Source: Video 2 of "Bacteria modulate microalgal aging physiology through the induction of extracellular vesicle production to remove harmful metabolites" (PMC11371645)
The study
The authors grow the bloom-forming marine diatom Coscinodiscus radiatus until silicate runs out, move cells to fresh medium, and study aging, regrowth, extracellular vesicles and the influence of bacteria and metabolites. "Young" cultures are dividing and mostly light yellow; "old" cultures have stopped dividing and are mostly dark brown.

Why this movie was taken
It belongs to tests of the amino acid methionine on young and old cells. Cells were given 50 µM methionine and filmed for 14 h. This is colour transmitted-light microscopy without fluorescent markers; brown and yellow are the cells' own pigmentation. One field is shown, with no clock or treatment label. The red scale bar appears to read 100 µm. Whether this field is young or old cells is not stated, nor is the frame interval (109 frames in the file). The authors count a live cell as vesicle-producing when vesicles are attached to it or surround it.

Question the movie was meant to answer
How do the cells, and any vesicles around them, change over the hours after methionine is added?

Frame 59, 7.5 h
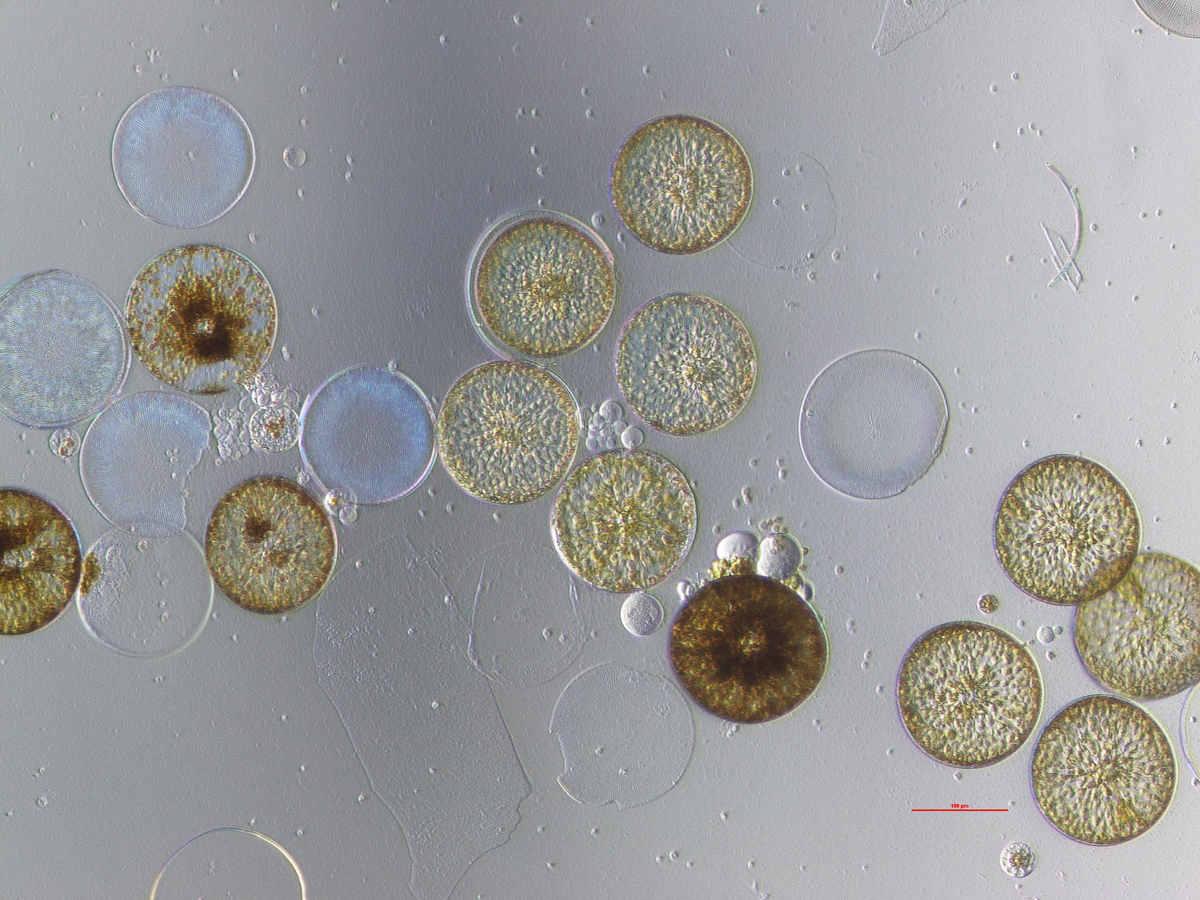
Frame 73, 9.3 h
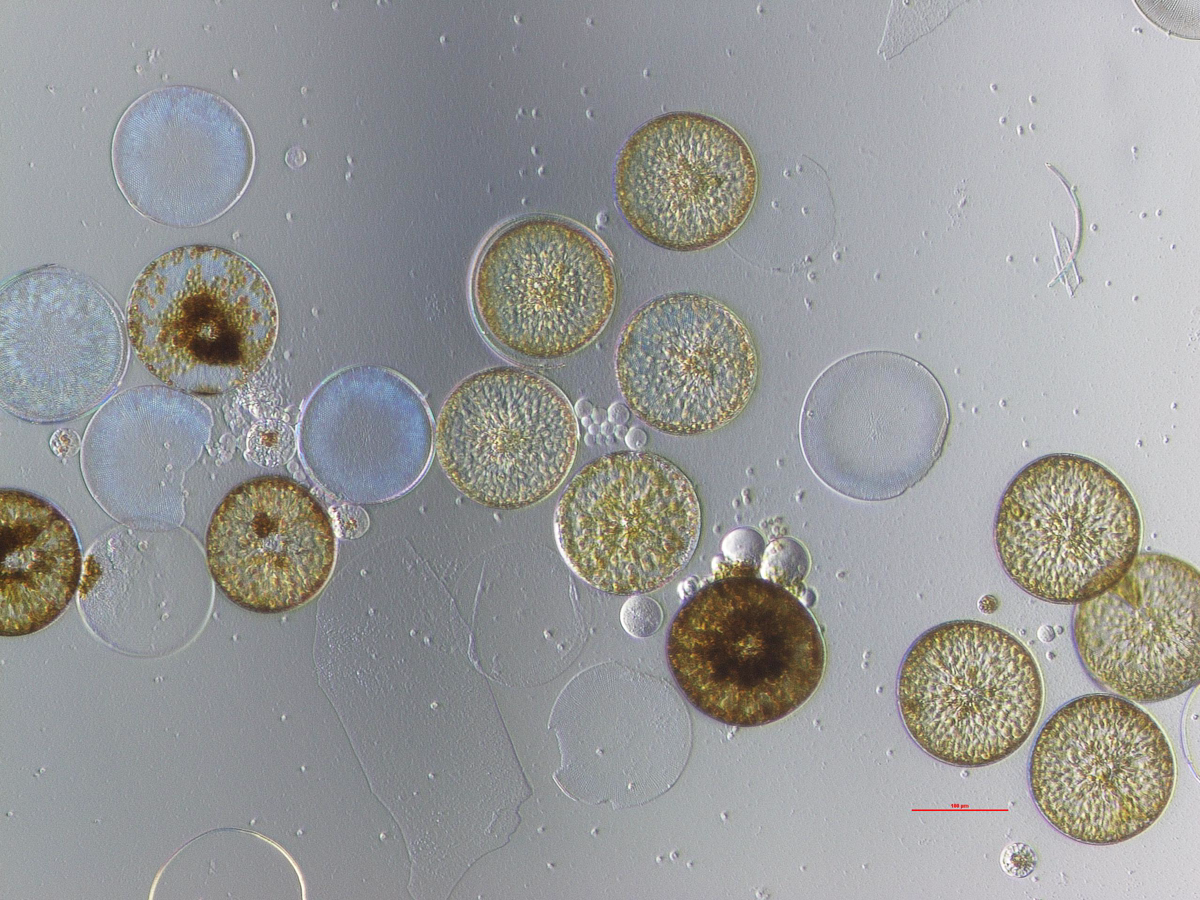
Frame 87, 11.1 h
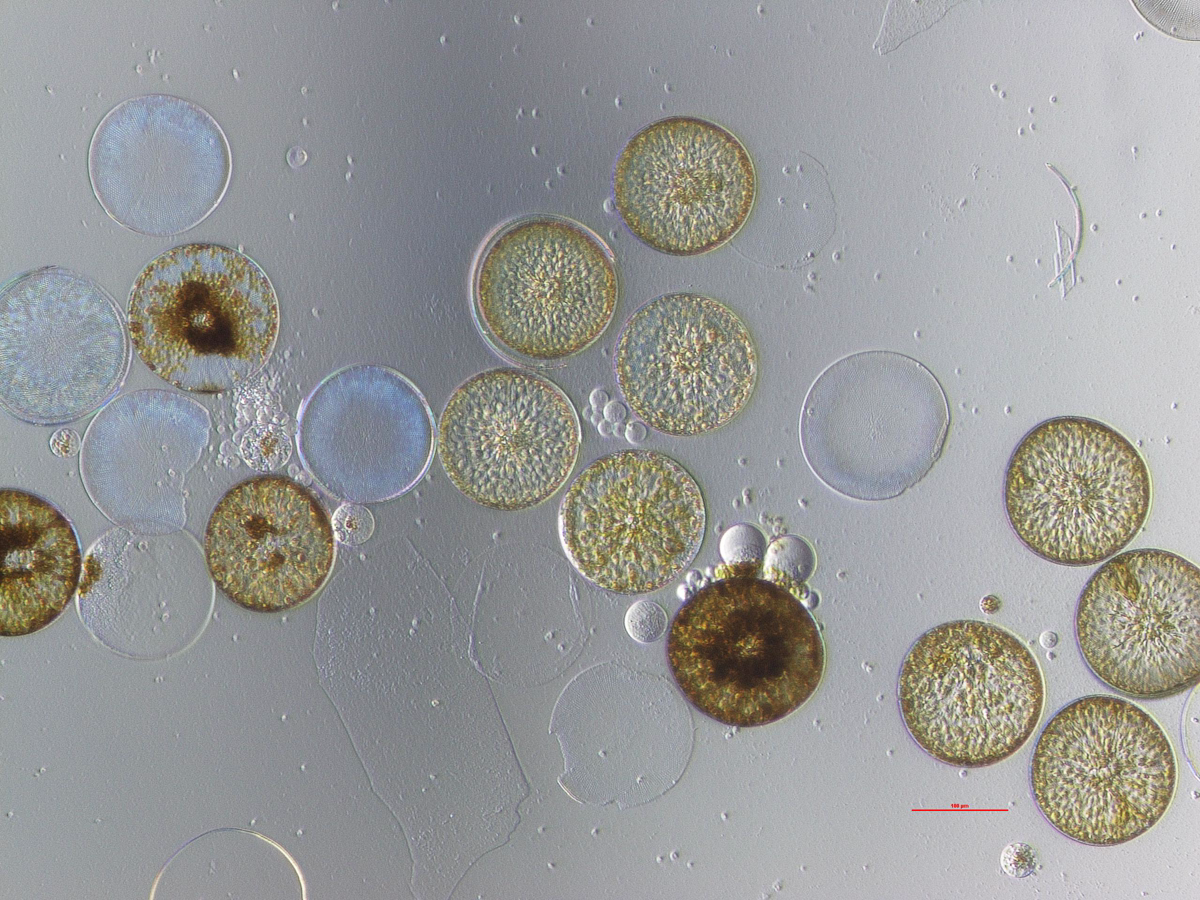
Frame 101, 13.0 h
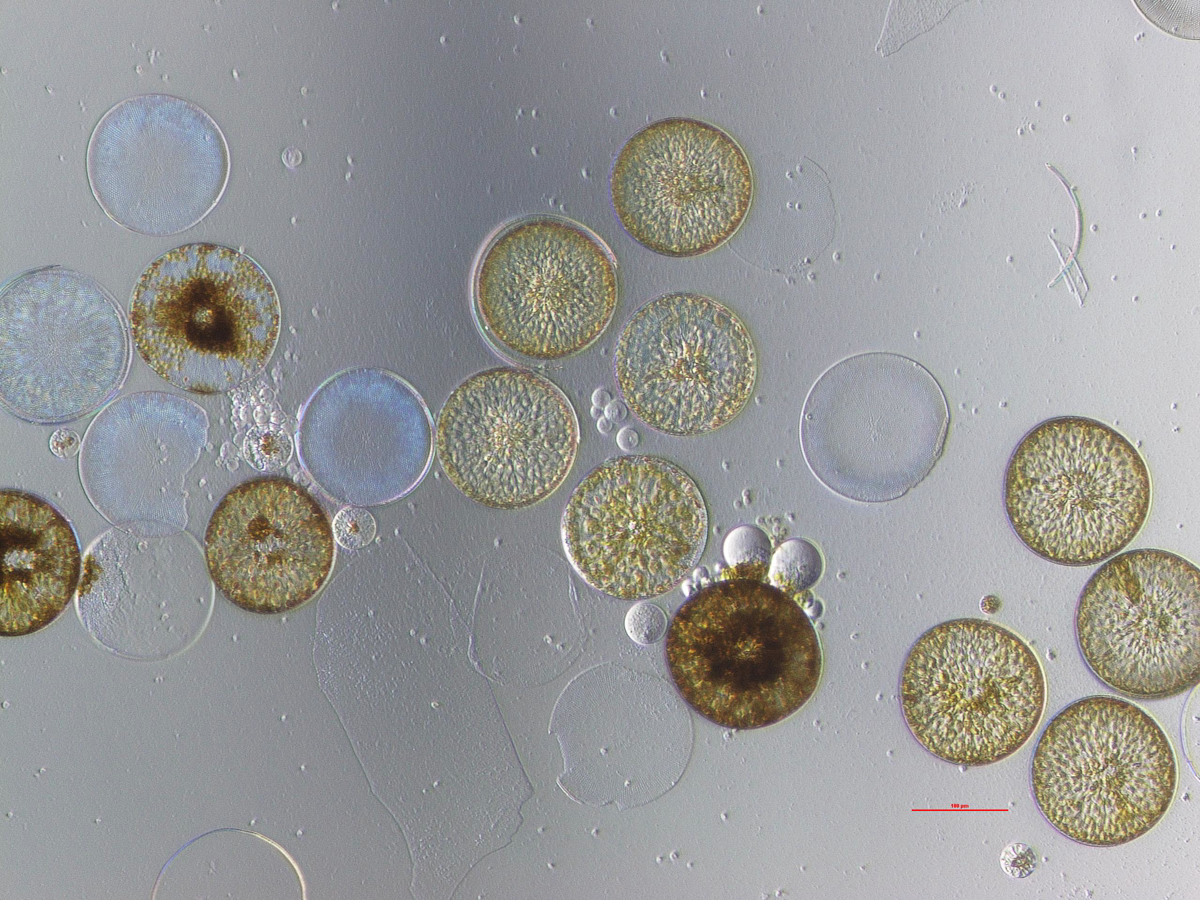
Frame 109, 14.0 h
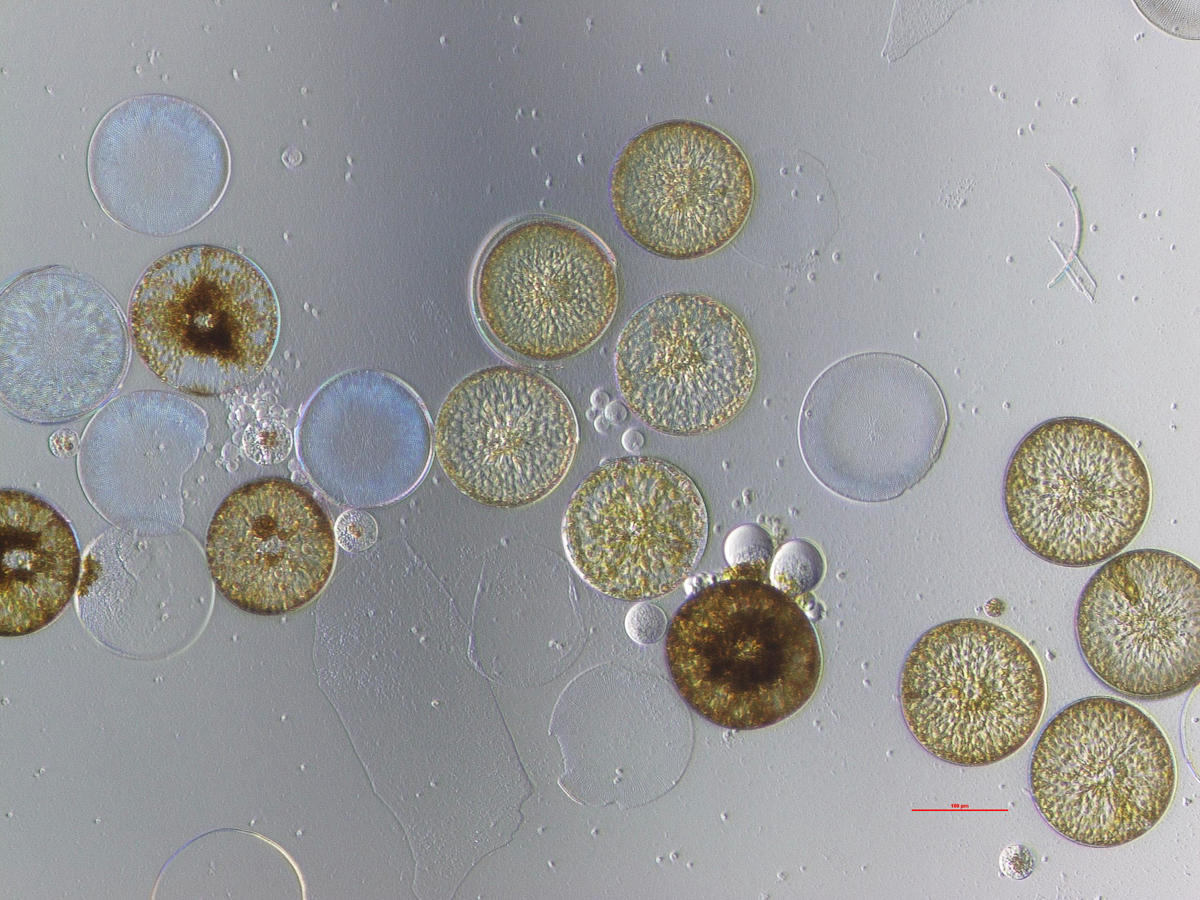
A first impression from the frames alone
One sister takes apart and rebuilds its radial plastid pattern in about two hours; the other sister does not. Seen: the plastids are radial and centred at 10.5 h, crowd one side at 11.1 h, and form a sparse, non-radial layer with a dense rim at 11.5 h. They form central patches at 11.9 h, mass on the opposite side at 12.3 h, and return to rays around a near-central focus by 13.0 h, holding to 14.0 h. The sister stays radial throughout. Established: in some centric diatoms the nucleus moves to the girdle for mitosis and daughter nuclei then recentre. Inference: this may be a whole division seen end-on, about 9–10 h after the cell parted from its sister, with the sisters out of step. If the cells are old or silicate-limited, that would be unexpected. The swap of the crowded side from one half to the other is the least explained part.

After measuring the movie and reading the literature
Diatom plastids trace a probable, unnoticed cell division
In one of eight diatom cells followed, the hub of the starburst of plastids slid to the cell edge, the starburst vanished for about 40 minutes, and it re-formed at the centre of a cell that stayed darker, as expected (but not proven) for a division seen end-on.

Coscinodiscus radiatus seen end-on looks like a starburst: plastids lie in rays that meet at a hub. In a related diatom the nucleus hangs centrally in a column of cytoplasm, so the hub probably marks it. This report concerns one of eight cells tracked, which parted from its sister about 1.5 h into the movie.

What is not shown comes first. No dye, side view, cleavage plane or release of new sisters is available, so division is inferred.

The first reader's description holds. The hub moves upward from frame 82 and reaches 0.7 of the radius by frame 87 (11.1 h), with plastids crowded round it. For about 40 min there is no radial order: the middle is sparse, the rim dense. The hub reappears above centre by frame 93 and is central by frame 96. Plastids then lie beside and below it, and the rays persist. The sister keeps its pattern, and light and outline are steady, so this is not focus, illumination or splicing.

A vegetative division is the best reading, about 75% likely. The journey fits a nucleus that goes to the girdle, divides and returns. Absorbance settles 25% above its level just before, against 0-6% in six other cells. Two small round bodies appear side by side at the hub, absent before and absent in the hub crops of five other cells. The change of crowded side has a simple reading: the hub comes back from the side it left by, and plastids gather away from its track.

Some measurements go against this. A pair known to be two stacked cells shows one pale hub, not two bodies. The absorbance rise is only about 17% over this cell's own early level, well below doubling. Loss of radial order alone is not special: cell c689 also scores low for seven frames. This cell had smaller plastid jumps earlier. An excursion or failed mitosis remains the main rival.

No release is expected in the time left: the fourth pair was stacked at frame 1 and parted only at frame 43. Methionine at this dose holds young-culture counts roughly flat over days and only partly inhibits growth in the fit, which leaves room for single divisions. Sister asynchrony rests on one pair.

The text, captions and figures opened (Figs 1 and 4, Extended Data Figs 2 and 8) do not mention the event. Video 1 is too coarse and dark for a fair test. The sequence is real and unreported here, but most likely ordinary diatom division.

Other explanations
1. Nuclear or cytoplasmic excursion without completed division, including failed mitosis: about 0.16. For: no release seen, modest absorbance rise, the stacked pair lacks two bodies. Against: lasting rise seen in no other cell measured; two new bodies.

2. Light or stress-driven plastid clumping: about 0.06. For: plastids crowd and absorbance can change with spacing alone. Against: the other cells under the same light do not do it; the hub moves first; the rays return.

3. First step of gamete formation, an equal division like a vegetative one at first (PMC3411613): about 0.02. No later stage seen.

4. Tilt, focus or illumination artefact: about 0.01. Outline, sister and background constant.

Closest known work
Nearest opened: PMC3411613 (passages), Actinocyclus, a radial centric diatom. Same: central nucleus in a cytoplasmic column in vegetative cells; it can move to the cell edge, drawn by a centrosome, in oogonia; meiotic nuclei near the periphery. Differs: sexual stages, no plastid time course.

PMC6124563 (passages), Aulacoseira: division and valve formation under microtubule inhibitors; an interphase nucleus with two nucleoli, a caution for the two bodies.

PMC11371645 (source, passages): counts growth, does not image division inside cells.

PMC9886994 (abstract opening in search only): live imaging of wall formation in two diatoms.

From memory, untested: older work on Coscinodiscus wailesii and reviews of diatom mitosis describe the nucleus going to the girdle and recentring. What is left as new: only the timed plastid sequence in one C. radiatus cell in methionine.

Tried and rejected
First crops cut off the upper half of the cell, repeated whole in a check. A check gave no output. In a check oblique lighting pulled the focus to the grid edge and two tracks slipped; both corrected in a check, where the 'mother' track (frames 1-11) fits poorly and is not used. Low radiality as a stand-alone marker was dropped: c689 also shows it. Two bodies as a general sign of stacked sisters was dropped: the fourth pair shows one hub. The Video 1 ranking was dominated by background and drift. Ten searches found no openly licensed time course of plastids in a dividing Coscinodiscus.

